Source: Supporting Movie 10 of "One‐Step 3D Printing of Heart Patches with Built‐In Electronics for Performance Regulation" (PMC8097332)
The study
The authors 3D print cardiac patches from three inks: heart cells in a hydrogel made from decellularized pig omentum, a conducting paste of graphite flakes in the silicone PDMS (electrodes), and PDMS with a surfactant (insulating layer). They test the mechanical and electrical properties of the electrodes, the state of the cells, and whether the electronics can record from and stimulate the tissue.

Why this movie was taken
It is part of the check on the living tissue in the patch. The cells are most likely ventricular heart cells from neonatal Sprague-Dawley rats, printed in the hydrogel and cultured for about 7 days. The file numbering leaves some doubt: other movies in the set show patches with heart muscle cells derived from human iPSCs. The view is a single greyscale panel, apparently transmitted light, with no fluorescent marker evident. No stimulation is mentioned for this movie. The dark area at left is not identified by the paper or a label. Frame interval and scale bar length are not given.

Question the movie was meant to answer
What, if anything, does the printed tissue do on its own after about a week in culture?

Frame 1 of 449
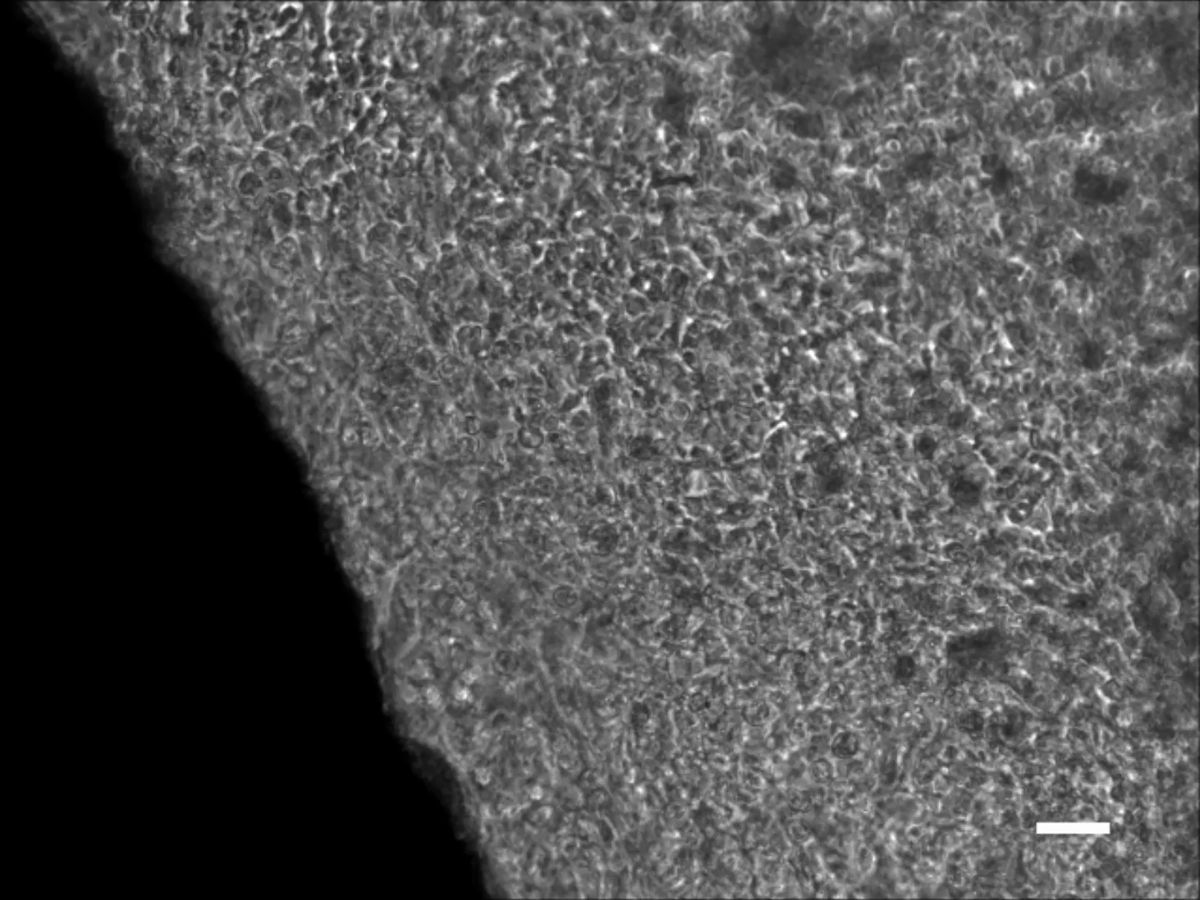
The living part of this patch is a dense population of heart cells, most likely neonatal rat ventricular cells though possibly human iPSC-derived cardiomyocytes, held in a hydrogel of decellularized omentum. Such preparations usually mix cardiomyocytes with fibroblasts, which transmitted light cannot separate. In cultured heart tissue generally, immature myocytes depolarize spontaneously, calcium entry triggers more release from the sarcoplasmic reticulum, and the myofilaments shorten until calcium is pumped away. Gap junctions pass the depolarization between neighbours, while cell adhesions and matrix transmit the force. The movie asks whether about a week of culture has joined these cells into tissue that beats unprompted, and whether they move together or in isolated patches.

Here the cells fill the gel almost without gaps: many keep rounded outlines, while slender, elongated profiles among them suggest that some have begun to spread. Crowding this tight would favour coupling but does not prove it. Darker patches within the tissue are probably thicker cell clumps or material out of focus. The tissue ends sharply against an opaque region that could be a printed graphite–PDMS electrode, though nothing identifies it. One frame cannot tell resting from contracted tissue; the evidence will be whether cells shift together and return.

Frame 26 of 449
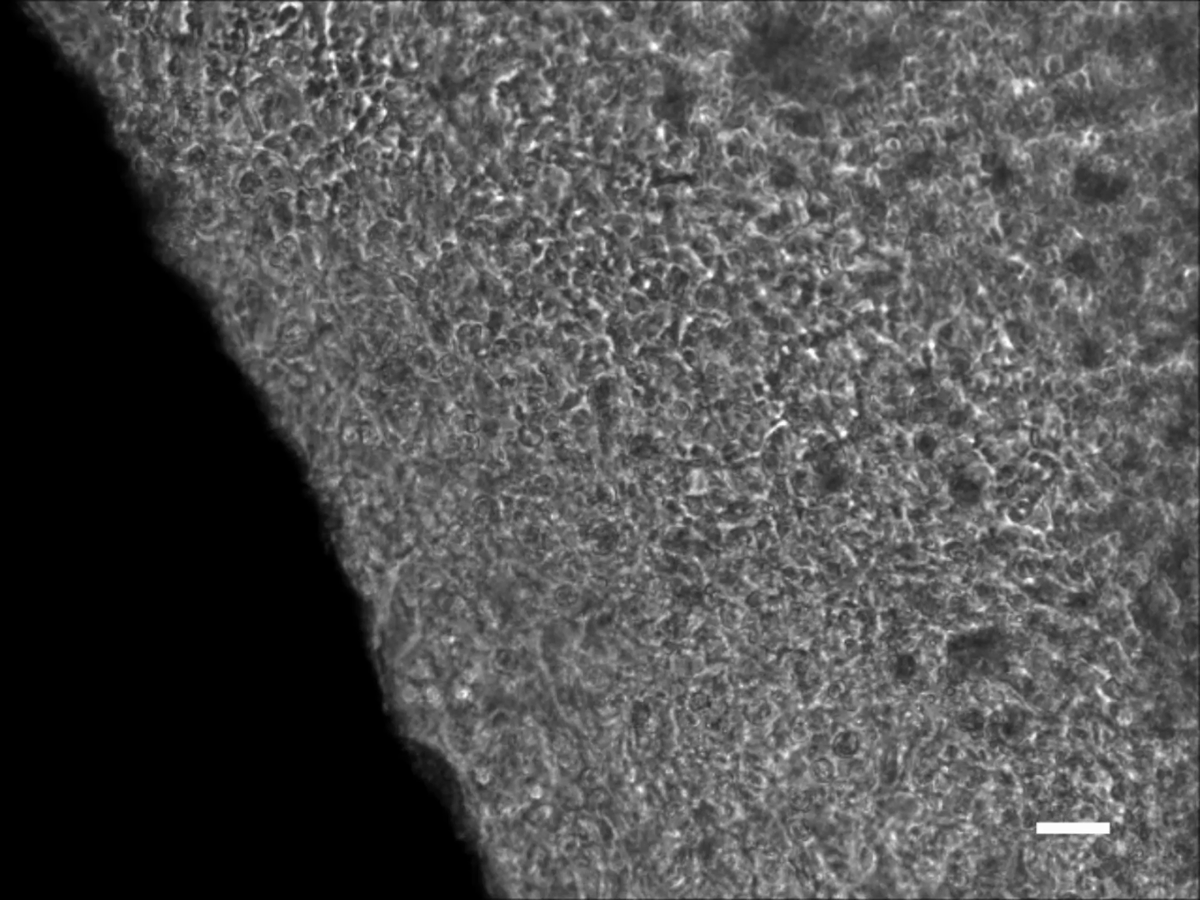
The tissue spends most of this stretch relaxed, then begins to move in the last few frames. At the very start the cells creep back a small distance into place, as if a contraction had just ended before the recording. From about frame 3 to 22 the rounded cells, slender cells and dark clumps then hold still, which fits diastole: low calcium, myofilaments producing no visible force.

From about frame 23 the cells far from the opaque edge are drawn together, roughly parallel to that edge, while cells beside it move much less. By frame 26 the shift is still only about a twentieth of a cell's width, but it has one shared direction. A pull that is strongest farthest from the opaque region and fades toward it probably comes from myocytes shortening just outside the view and dragging this field through the gel and cell contacts. Whether the cells here have been activated themselves cannot yet be told.

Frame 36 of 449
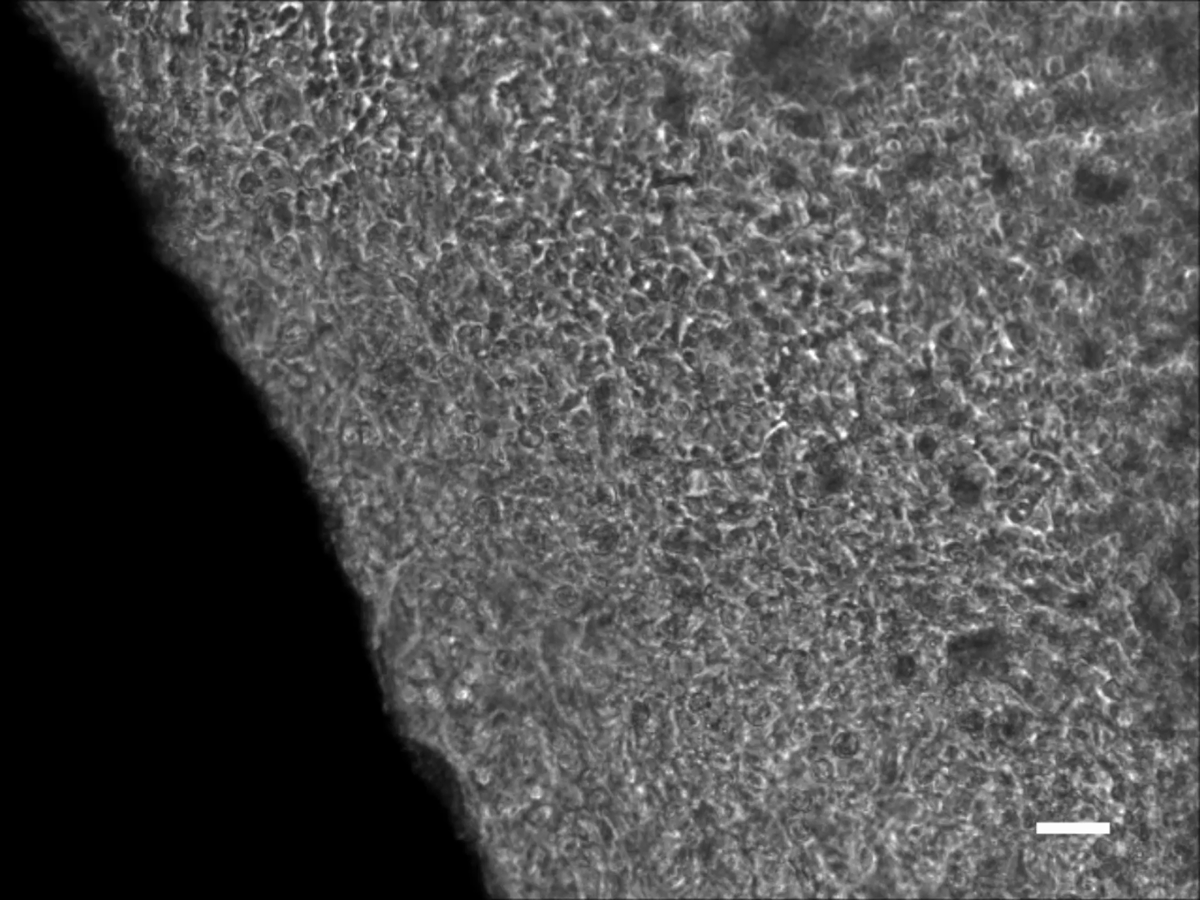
The tissue contracts: within two or three frames the whole cell-filled field reverses out of the first tug and swings toward the opaque edge. The shift peaks near frame 29 and the cells are back in place by about frame 34. Typical cells travel less than a tenth of their own width; those just inside the strip of tissue beside the opaque edge travel most, perhaps a fifth.

The opaque edge itself does not move, and neighbouring regions move different distances in different directions, so this is deformation of the tissue and not a shift of the stage. In heart muscle generally, depolarization lets calcium in, more is released from the sarcoplasmic reticulum, myofilaments shorten, and calcium removal then lets elastic recoil restore length. The two steps suggest that shortening began outside the view and then took hold here, although transmitted light reports only the movement and not the voltage or calcium behind it.

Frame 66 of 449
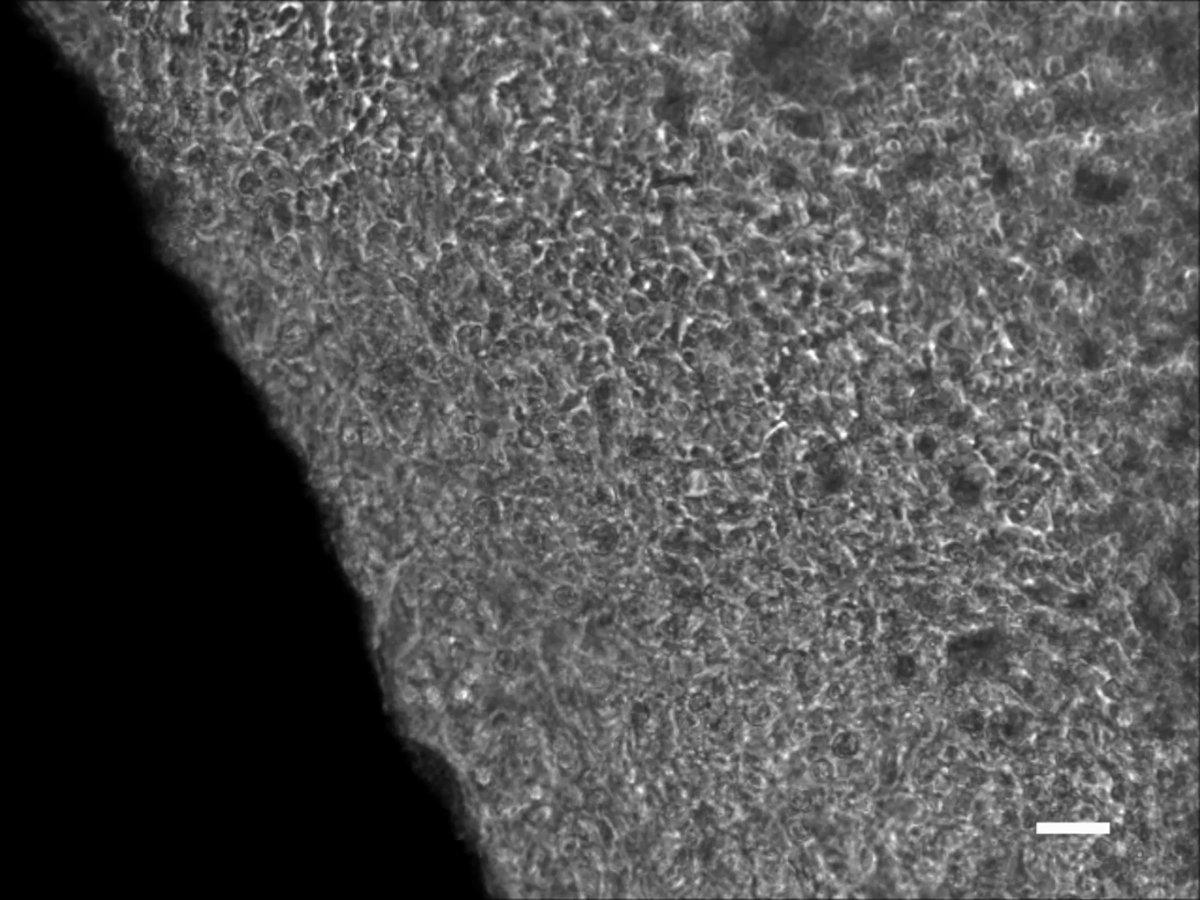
The tissue rests, then beats a second time. Between about frames 34 and 55 the cells hold the same spacing, a true pause in which the myocytes are probably in diastole. From about frame 56 the cells far from the opaque edge are again tugged roughly parallel to it, then the whole field swings toward it, peaks near frame 60 and is almost relaxed by frame 66.

The second beat repeats the first in sequence, direction and size, about 31 frames later. A chance knock or focus slip would not reproduce the same two-step pattern of stretch and release, so this is cyclic contraction. The cells share the movement across the field, which requires them to be linked mechanically; electrical coupling through gap junctions would explain the close timing, but the movie does not measure it.

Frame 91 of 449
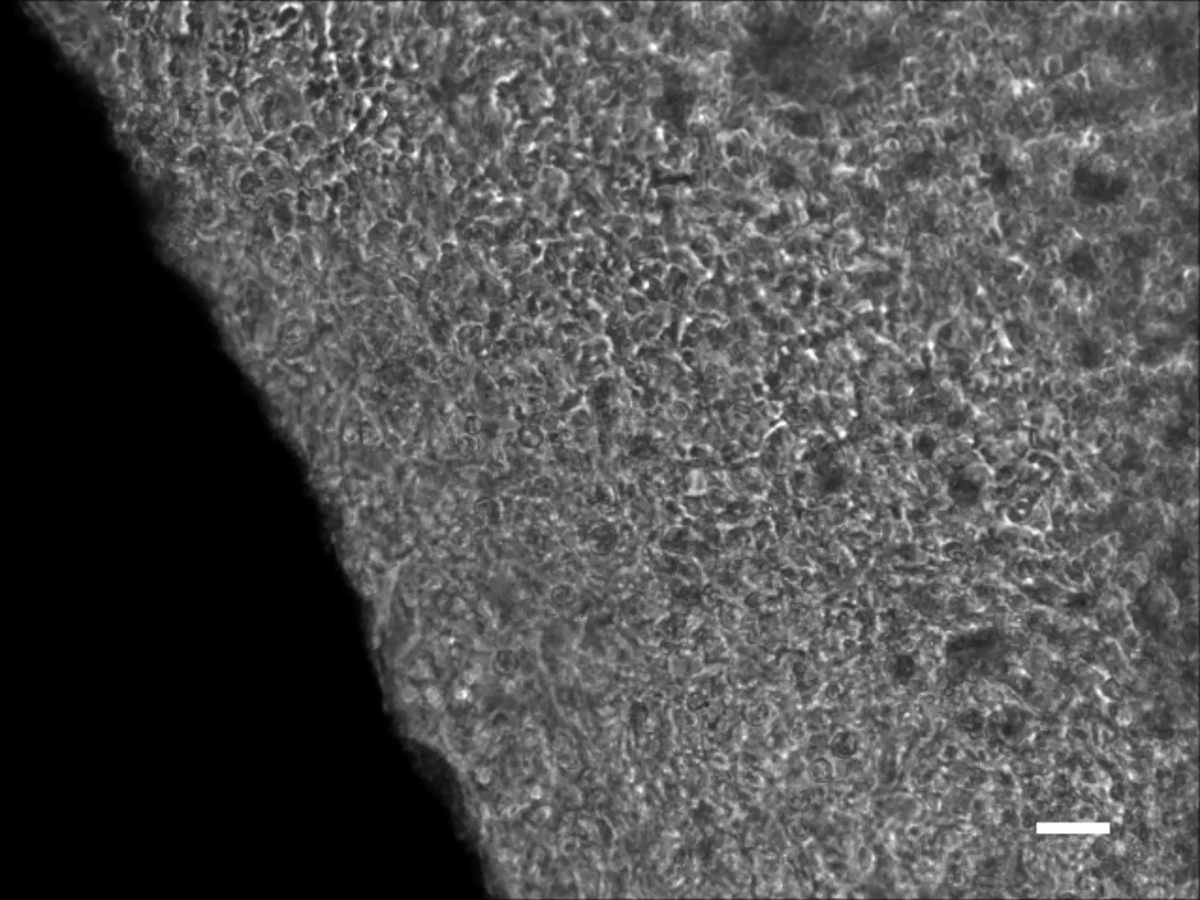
The tissue completes another pause and enters its third beat. From about frame 67 to 87 the dark clumps, the cell borders and the angular cell outline keep their spacing. From about frame 88 the cells far from the opaque edge are drawn parallel to it, and by frame 91 the field has already turned and is moving toward that edge, about halfway to a full contraction.

The cycle is mostly rest: movement takes about ten frames and quiet about twenty. That fits a slow pacemaker with a long diastole, when calcium is cleared and the gel and cells recoil fully before the next discharge. The first tug has led each beat so far, so contraction seems to reach the tissue beyond the view before it develops here. The frame interval is unknown, so this cannot be turned into a rate or a conduction speed.

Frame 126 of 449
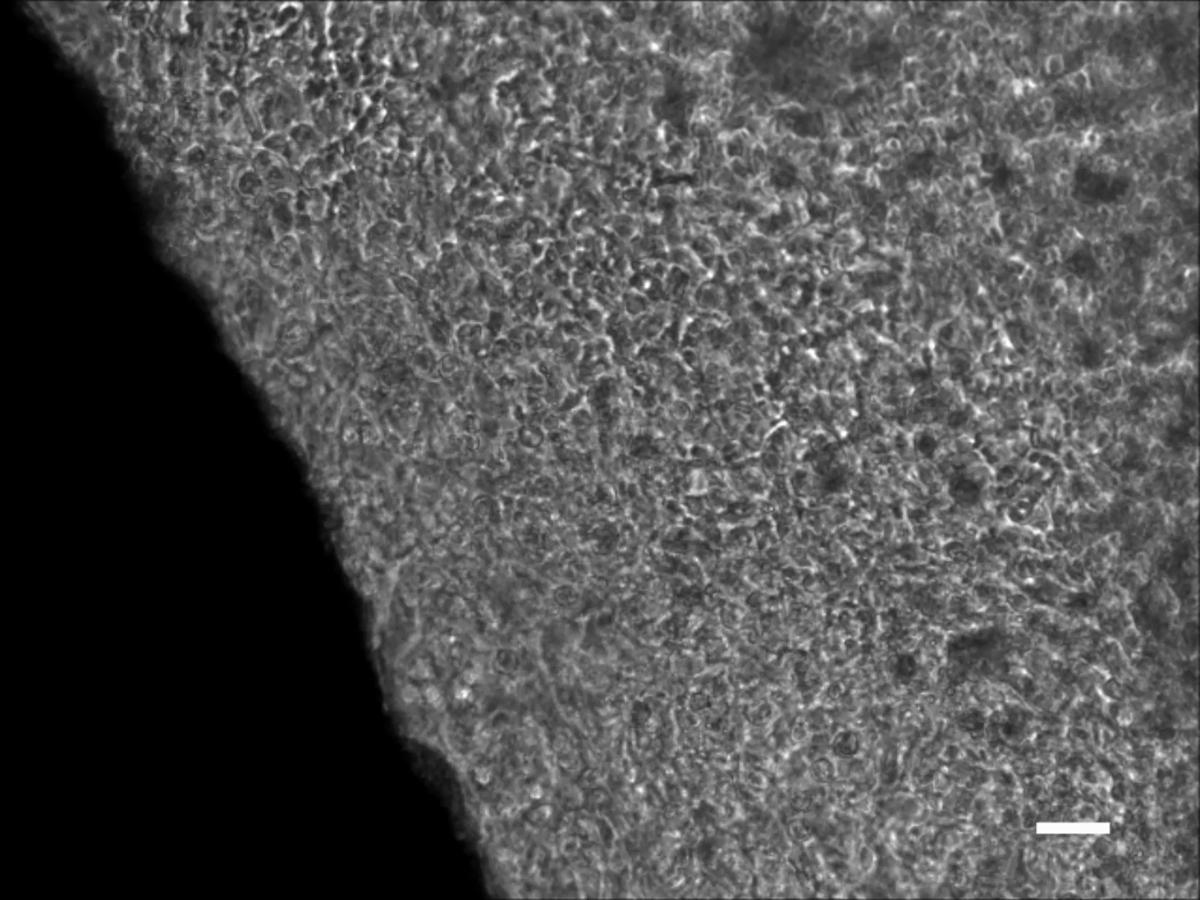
The tissue reaches the peak of its third beat near frame 93, is relaxed again by about frame 98, and rests until about frame 123. Then the next tug starts: by frame 126 the cells far from the opaque edge have been pulled parallel to it by the same small distance as before earlier beats, while cells close to the edge move about half as far and the edge stays put.

This cycle is a little longer than the previous one, about 36 frames between the starts of movement against about 32. The rhythm is therefore regular but not metronomic. Unpaced cultures of rodent ventricular cells show such beat-to-beat variability (PMC9541716), because spontaneous depolarization in immature myocytes is not timed exactly. The movie cannot show whether one pacemaker site or several set the timing.

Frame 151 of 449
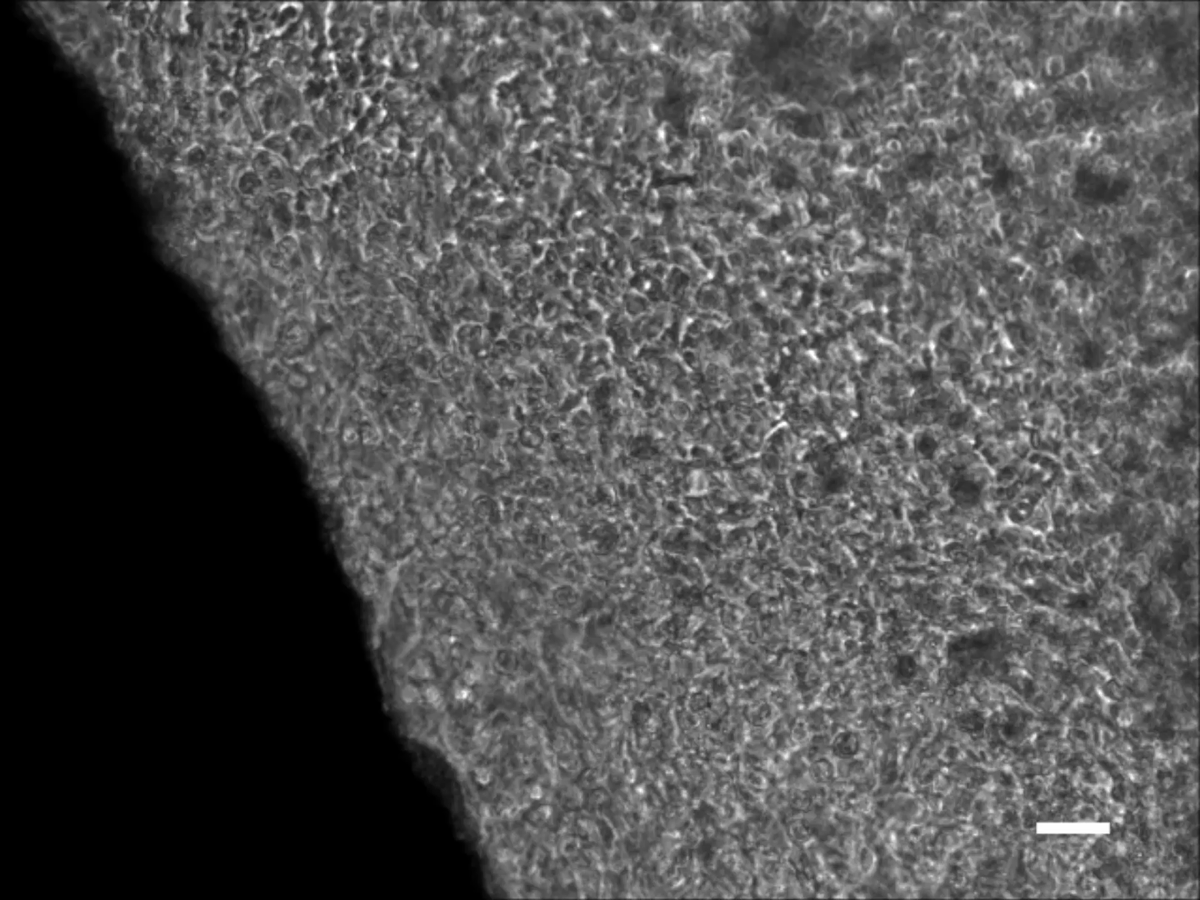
The tissue delivers its fourth beat at the start of this interval, peaking near frame 129, and is relaxed by about frame 134. For the rest of the interval the angular cell outline, the bright-bordered cells and the dark clumps hold still.

The beat shows where the tissue shortens. Cells deep in the field move toward the opaque edge, cells beside that edge slide along it, and the two flows meet in a strip of tissue next to the border, which is squeezed by about one to two per cent in area. Farther away the tissue moves almost as a sheet or is slightly stretched. The myocytes of the strip are probably shortening against the unmoving border and reeling in the rest, although thickening out of the focal plane or uneven gel stiffness could shape the same map. Full return after the beat shows elastic recoil and no lasting compaction.

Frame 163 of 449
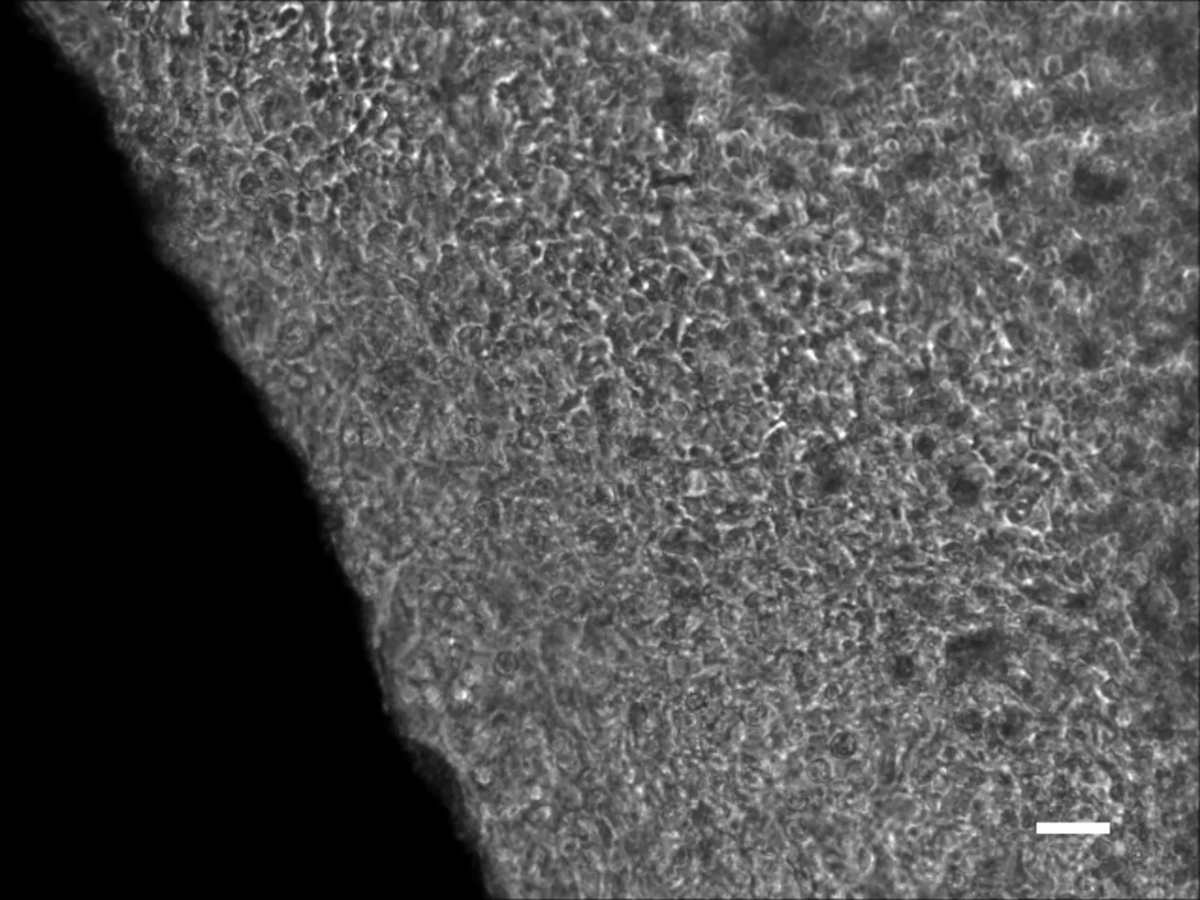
The tissue rests until about frame 158 and then starts its fifth beat. The order of events is clear here. From frame 159 to 161 the cells far from the opaque edge are drawn roughly parallel to it, with cells near the edge lagging and moving less. At frame 162 the pull turns, and by frame 163 the whole field is swinging toward the edge at more than four-fifths of a full contraction.

The simplest account is that shortening begins beyond the view, on the side away from the opaque region, passively stretching this field, and that the local myocytes shorten two to four frames later and win the tug-of-war. A spreading excitation would do this. Mechanical order is only an indirect guide to electrical order, however: in sheets of human iPSC-derived cardiomyocytes, contraction did not necessarily start in the order in which the cells were excited (PMC7511828).

